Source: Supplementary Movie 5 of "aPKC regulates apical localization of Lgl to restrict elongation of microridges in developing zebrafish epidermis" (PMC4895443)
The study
The authors ask whether regulators of apical-basal cell polarity, including the apical kinase aPKC, affect microridges. These are actin-based protrusions on the apical surface of the periderm, the outermost layer of the epidermis. They use mutants, morpholino knockdown, fixed staining and live confocal imaging of embryos.

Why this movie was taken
It is the aPKC knockdown part of a live-imaging set that also includes wild-type embryos. The embryo is an apkc morphant (antisense morpholino against aPKCλ). Peridermal cells express LifeActRFP in clones from an injected plasmid; it labels F-actin, shown here in greyscale. Single panel. The embryo is anaesthetised and mounted in agarose. The movie covers 19-22 hours post fertilization, one frame every 12 min, 15 frames. The yellow box marks an area of 100 x 75 pixels (in the original image) that is enlarged in a companion movie. No clock or scale bar is visible in the frames supplied.

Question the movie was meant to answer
What do the apical actin structures of peridermal cells do over this period when aPKC is reduced?

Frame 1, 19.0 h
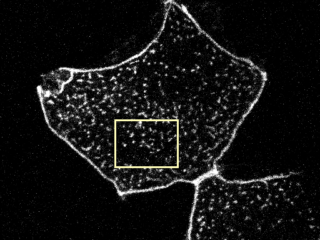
The periderm is the embryo's outermost epithelium, a sheet of flat cells sealed to one another by actin-rich junctions. On its outward-facing surface, each cell builds actin protrusions. Work on zebrafish periderm shows that these begin as short pegs, which can join and lengthen into microridges, the winding ridges of older skin, through branched actin assembly and actomyosin contraction. aPKC helps define the apical domain, so knocking it down tests whether this polarity kinase restrains or supports peg assembly and elongation.

LifeActRFP reports F-actin only in clonal cells, so one polygonal cell and part of a second, touching it at a corner, stand out while their unlabelled neighbours are dark. At 19 h both cells have a continuous-looking cortical actin belt, so reduced aPKC has not visibly dismantled their borders. Their apical actin is mostly separate puncta, probably pegs, with some short rods and a few curved chains toward the larger cell's margins. Long ridges are absent, and puncta are sparser toward one apex. At another corner, an actin arc bounds a small, dimly labelled compartment, perhaps a local protrusion or a fragment of an adjoining cell. One frame cannot show whether the rods are growing or transient.

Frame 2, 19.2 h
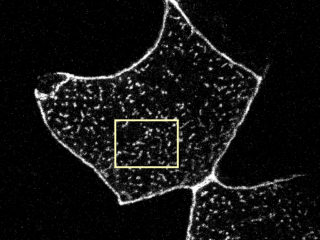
The apical actin is turning over or rearranging faster than the 12-minute sampling. Most puncta and rods can't be matched one-to-one with those at 19.0 h, and the curved chains near the larger cell's margin are gone, so those at least were transient. Short, separate rods are now slightly more common. They also occupy the lower part of the boxed region and the narrow apex, both sparsely populated before, so that earlier sparseness was not a fixed feature. Pegs may be briefly joining and splitting, or being disassembled and rebuilt; this interval can't separate these, and a small focus change could add to the difference. No long ridge has formed.

The cortical belt stays continuous while the cell changes shape modestly: one long border bows further inward and the opposite corner extends, probably as tension shifts between neighbours. The actin arc bounding the small corner compartment moves outward, toward the corner, as the compartment's interior dims and F-actin builds up at one base. The cell is therefore already advancing into the compartment's space.

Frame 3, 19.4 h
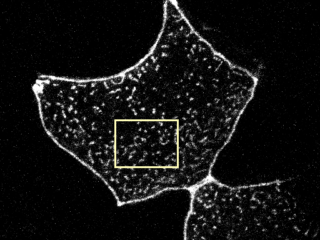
The cell closes off its small corner compartment within this one interval. The actin arc that bounded it is gone, and the long concave border now runs almost to the corner along what had been the compartment's outer rim, where F-actin is packed into a dense focus. The belt thus takes in the compartment's former space instead of excluding it, so the cell's apical surface has probably spread back over the corner. A neighbour's overlapping protrusion withdrawing, or a membrane pocket being reabsorbed, would look similar. A new, much smaller actin loop sits just inside the concave border, and the opposite border has become scalloped, so the cortex is being remodelled at several sites while the rest of the belt stays continuous.

Apical actin again can't be matched peg for peg, supporting ongoing turnover or rearrangement. It is still puncta and short rods, with a few curved or ring-like groups in both cells, perhaps pegs briefly aligning. Finer, fainter rods crowd toward the border leading to the shared corner, while the upper centre stays sparse. Under reduced aPKC, there is still no net progress to long ridges.

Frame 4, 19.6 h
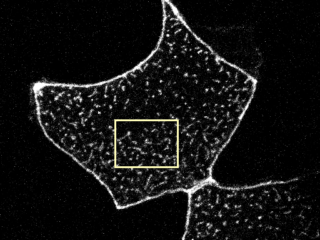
The cell finishes closing its corner: the concave border's end has moved inward to meet the dense F-actin focus, and the two now form one compact vertex. This fits a contractile cortex pulling slack membrane taut, though a neighbour pushing in would look much the same. The small loop inside that border is gone, leaving only short spurs there, and the scalloped border opposite has straightened. Both were therefore brief cortical distortions, resolved within about 12 minutes without a visible break in the belt.

On the apical surface, the overall balance of pegs and rods has hardly changed, but a few chains are longer than most at 19.4 h, including a bent chain in the boxed region, a straight rod near the lower border and a thin strand reaching the lower-left cortex. The earlier ring-like groups have mostly dispersed. Pegs can thus still align or fuse with reduced aPKC, but as chains have already come and gone, this isn't yet evidence of lasting elongation. The upper centre remains sparse.

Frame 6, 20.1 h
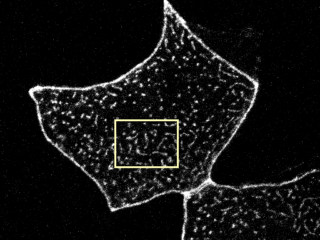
Pegs are now linking into longer, curved chains in parts of both cells, the clearest step yet toward ridge-like actin with aPKC reduced. In the larger cell, thin strands appeared first near the corner and border on the side facing the second cell. By 20.1 h, winding chains also fill much of the boxed region, and a long curved strand marks the second cell. The individual chains seen at 19.6 h, including the straight rod near the lower border, did not last, so chains are probably still being assembled and broken up. The net rise is small: the larger cell has somewhat more long strands at once (about 17, against 13 at 19.6 h), but most structures are still pegs and short rods and their average length has barely changed.

The change is regional: the opposite flank is still mostly puncta, and the upper centre is sparse. Rods in the narrow apex roughly follow its long axis, perhaps guided by tension or crowding there.

The dense focus at the closed corner has shrunk and the vertex now points slightly outward, as expected if a local contraction has relaxed. The larger cell's cortical belt remains continuous. The second cell's upper border shows a narrow gap between two slightly offset segments, so its junctional actin is being remodelled or leaves the focal plane there.

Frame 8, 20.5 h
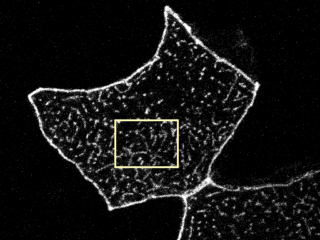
Ridge-like linking has spread to the larger cell's opposite flank, which was mostly puncta at 20.1 h. Pegs there first gave way to short rods, and by 20.5 h many form winding chains, with others below and within the boxed region. The box's earlier chains had largely broken up or been rearranged midway, so its present curved strands are probably new assemblies. With aPKC reduced, pegs can still link over more of the apex, but the chains aren't yet stable.

The trend isn't uniform. The narrow apex has lost its aligned rods and is now mostly puncta, and the upper centre remains sparse. The second cell has lost its long curved strand, though pegs line up beside one border. Local conditions, perhaps cortical tension, probably shift the balance between linking and breakup.

The apex has pulled back slightly and the concave border has kinked, with a new small actin loop inside it. Another loop near the right-hand corner came and went, so brief cortical remodelling continues within the larger cell's intact belt. The gap in the second cell's upper border persists, its two ends slightly overlapping midway.

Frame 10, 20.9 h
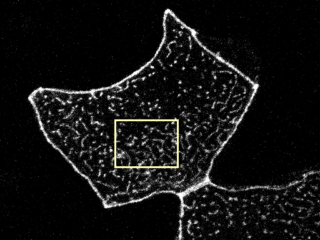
Pegs keep linking and separating, and the places where chains form have shifted again. Along the flank facing the second cell and near its upper corner, F-actin now forms more continuous, winding strands, and the narrow apex, mostly puncta at 20.5 h, has a hooked chain and a thin strand. Strands running roughly parallel to the lower border have also appeared, a stack of them midway and fainter lines closer to the border by 20.9 h. The second cell also has more short, curved chains. The opposite flank briefly built longer arcs, but these have given way to shorter rods and puncta. In the boxed region, straight rods meeting at an angle formed midway and were then replaced by finer curved strands and a dense actin cluster. So with aPKC reduced, linking still occurs widely, but most chains away from the borders cannot be recognised one frame later. The upper centre remains mostly sparse pegs.

The concave border has smoothed, while the borders beside the apex and near the shared vertex now bow inward. Tension is probably being redistributed among neighbours. The larger cell's belt is still continuous, and the gap in the second cell's upper border has closed.

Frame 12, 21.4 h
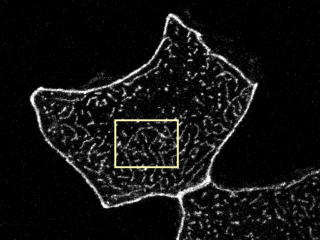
Pegs are now linked into the longest strands so far, mostly in the larger cell. In the boxed region, the dense cluster and fine strands of 20.9 h first gave way to short branching rods, then to a long arch with finer strands beneath it. Toward the shared vertex, nearly parallel, fairly straight strands replace shorter winding ones, and the opposite flank regains curved chains. With aPKC reduced, pegs can therefore still join into ridge-like actin, though the arch is too new to judge its stability.

Strands also run alongside the concave and lower borders. Both were present midway, and similar, more broken lines lay beside both borders at 20.7-20.9 h, so these sites seem to keep their strands longer than the rest of the surface. Their alignment suggests guidance by cortical tension, but they could be actin shed from the belt rather than linked pegs.

Linking remains uneven: the apex has returned to short rods and puncta, the upper centre is sparse, and the second cell has mainly pegs and short rods. The border beside the apex has become notched while the lower border has flattened, so tension is probably still shifting across an intact belt.

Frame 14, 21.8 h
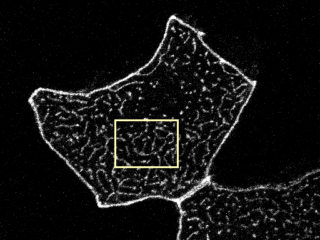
Pegs have separated and relinked into a new set of winding chains, so even the longest ridge-like strands remain temporary with aPKC reduced. The arch in the boxed region had broken into short rods and a branched cluster by 21.6 h. By 21.8 h these had given way to a ring-like chain, with another chain crossing the box's edge. Near the lower-left corner, hairpins and closed loops are now prominent. They replace the strands beside the lower border, which outlasted most chains but were not permanent. The nearly straight strands toward the shared vertex are also shorter and more winding. Even so, more patches of the apex resemble their state one frame earlier than in the first hour, so turnover may be starting to slow as strands lengthen.

The strand along the concave border persisted midway, and curved strands there now meet the cortical belt. This strengthens the idea that some border strands are belt-derived, though pegs linking to the belt would look similar. The notch beside the apex has straightened, leaving a small actin loop inside, while the lower-left corner has extended, so the belt is still being remodelled. The second cell has gained short curved chains; the larger cell's upper centre stays sparse.

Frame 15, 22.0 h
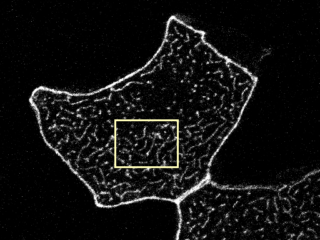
The apical actin has reorganised once more, ending the movie with more linked pegs than at 19 h but still no settled ridge pattern. In the boxed region the ring-like chain has opened into separate curved strands, and the hairpins near the lower-left corner have given way to rods and short chains. On the flank facing the second cell, F-actin now forms a long, gently curved strand roughly parallel to the border. The second cell has gained branching strands beneath its upper border. The larger cell's upper centre remains isolated pegs, so linking probably depends on local peg density or tension.

The long arc joined to the concave border has broken into a free chain, and the loop beside the apex has opened, while a neighbouring border strand persists. Belt attachments are therefore also temporary, though some outlast most chains.

Over three hours the larger cell's actin structures have become about 25-50% longer on average, and its long strands have gone from about 14 to 26 as the smallest pegs became fewer. Net linking has therefore exceeded separation despite continual turnover. Wild-type periderm cells filmed over the same hours show no such lengthening and remain pegs and short rods. That fits aPKC normally restraining elongation, although each condition is represented here by only two cells.

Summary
Periderm cells build their outer surface from short actin pegs that can link into longer ridge-like strands while an actin-rich cortical belt marks the border with neighbours. At 19.0 h, with aPKC reduced, LifeActRFP showed mostly separate pegs, a few short rods and some curved chains near the larger cell's margin. By 19.4 h that cell's belt had extended around a small corner compartment and the arc inside it had vanished, leaving a dense F-actin focus that later dispersed. Pegs were linking into longer chains by 20.1 h, first on the side facing the second cell, and by 20.5 h on the opposite flank. Most chains could not be followed for more than one or two 12-minute intervals. The longest strands of 21.4 h, including an arch in the boxed region, had been rearranged by 21.8 h. At 22.0 h the larger cell's structures were about 25-50% longer on average than at 19.0 h and its small pegs were fewer. The second cell gained moderately long chains but no clear rise in average length, and the larger cell's upper centre kept isolated pegs. The larger cell's belt stayed continuous after the corner closed, as borders bowed, notched and straightened; the second cell's upper border was briefly split (20.1-20.5 h).

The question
With aPKC reduced, apical actin changes from mostly pegs to a mixture of pegs, rods and winding ridge-like strands, through repeated linking and separation. Compare 19.0 and 19.4 h with 20.5, 21.4 and 22.0 h. Elongation is therefore a net trend, and no settled ridge pattern forms. In the study's wild-type movie of the same ages, apical actin stays as pegs and short rods and does not lengthen. The contrast supports aPKC restraining elongation, in line with later work from the field, which describes aPKC limiting it by controlling Lgl and non-muscle myosin II at the apical surface (PMC6704121). This movie alone cannot show that mechanism: it follows one full cell and part of another, in one embryo, with no measure of knockdown. Sampling every 12 minutes also cannot separate peg fusion from disassembly and rebuilding. The study's morphant movie taken every 30 s at 21 h shows strands changing gradually, with fusion events marked, so at least some lengthening at that age is by joining.

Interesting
1. The larger cell's upper centre stays sparse from 19.0 to 22.0 h while strands form around it. Its few pegs are not consistently dimmer than those elsewhere, so poor focus alone is an unlikely cause. Linking may need a threshold peg density, or this membrane may be curved. Earlier periderm work also found protrusions and ridges prominent at the cell's edge before they covered the surface (PMC6704121). The pattern is clear, its cause uncertain. Full z-stacks with a membrane marker, comparing local peg density with later strand length, would test this.

2. Strands beside the concave border run parallel to it, sometimes join the belt and appear to outlast most chains (broken lines from 20.7 h, clear at 21.4-22.0 h). Border tension may align and stabilise them, or the belt may shed them. They are not unique to reduced aPKC: a wild-type cell in the study's 23-30 h movie forms long strands and border-parallel lines soon after dividing at about 28 h. The two morphant cells meet at a short, dense junction and might be recent sisters, so division history could contribute to elongation here. That is a guess, as no division is seen. Imaging from before division every few seconds, with laser cuts to the border or myosin inhibition, could distinguish these.

3. The corner compartment disappears between 19.2 and 19.4 h, leaving dense F-actin. Its inner arc had already moved outward from 19.0 to 19.2 h, and the new belt follows its outer rim, so the cell's apical surface probably spread back over the corner. A neighbour's overlapping protrusion withdrawing, or a reabsorbed pocket, remains possible. Closure is clear, identity unknown. Membrane and myosin reporters in all cells, in morphants and wild type, would help.

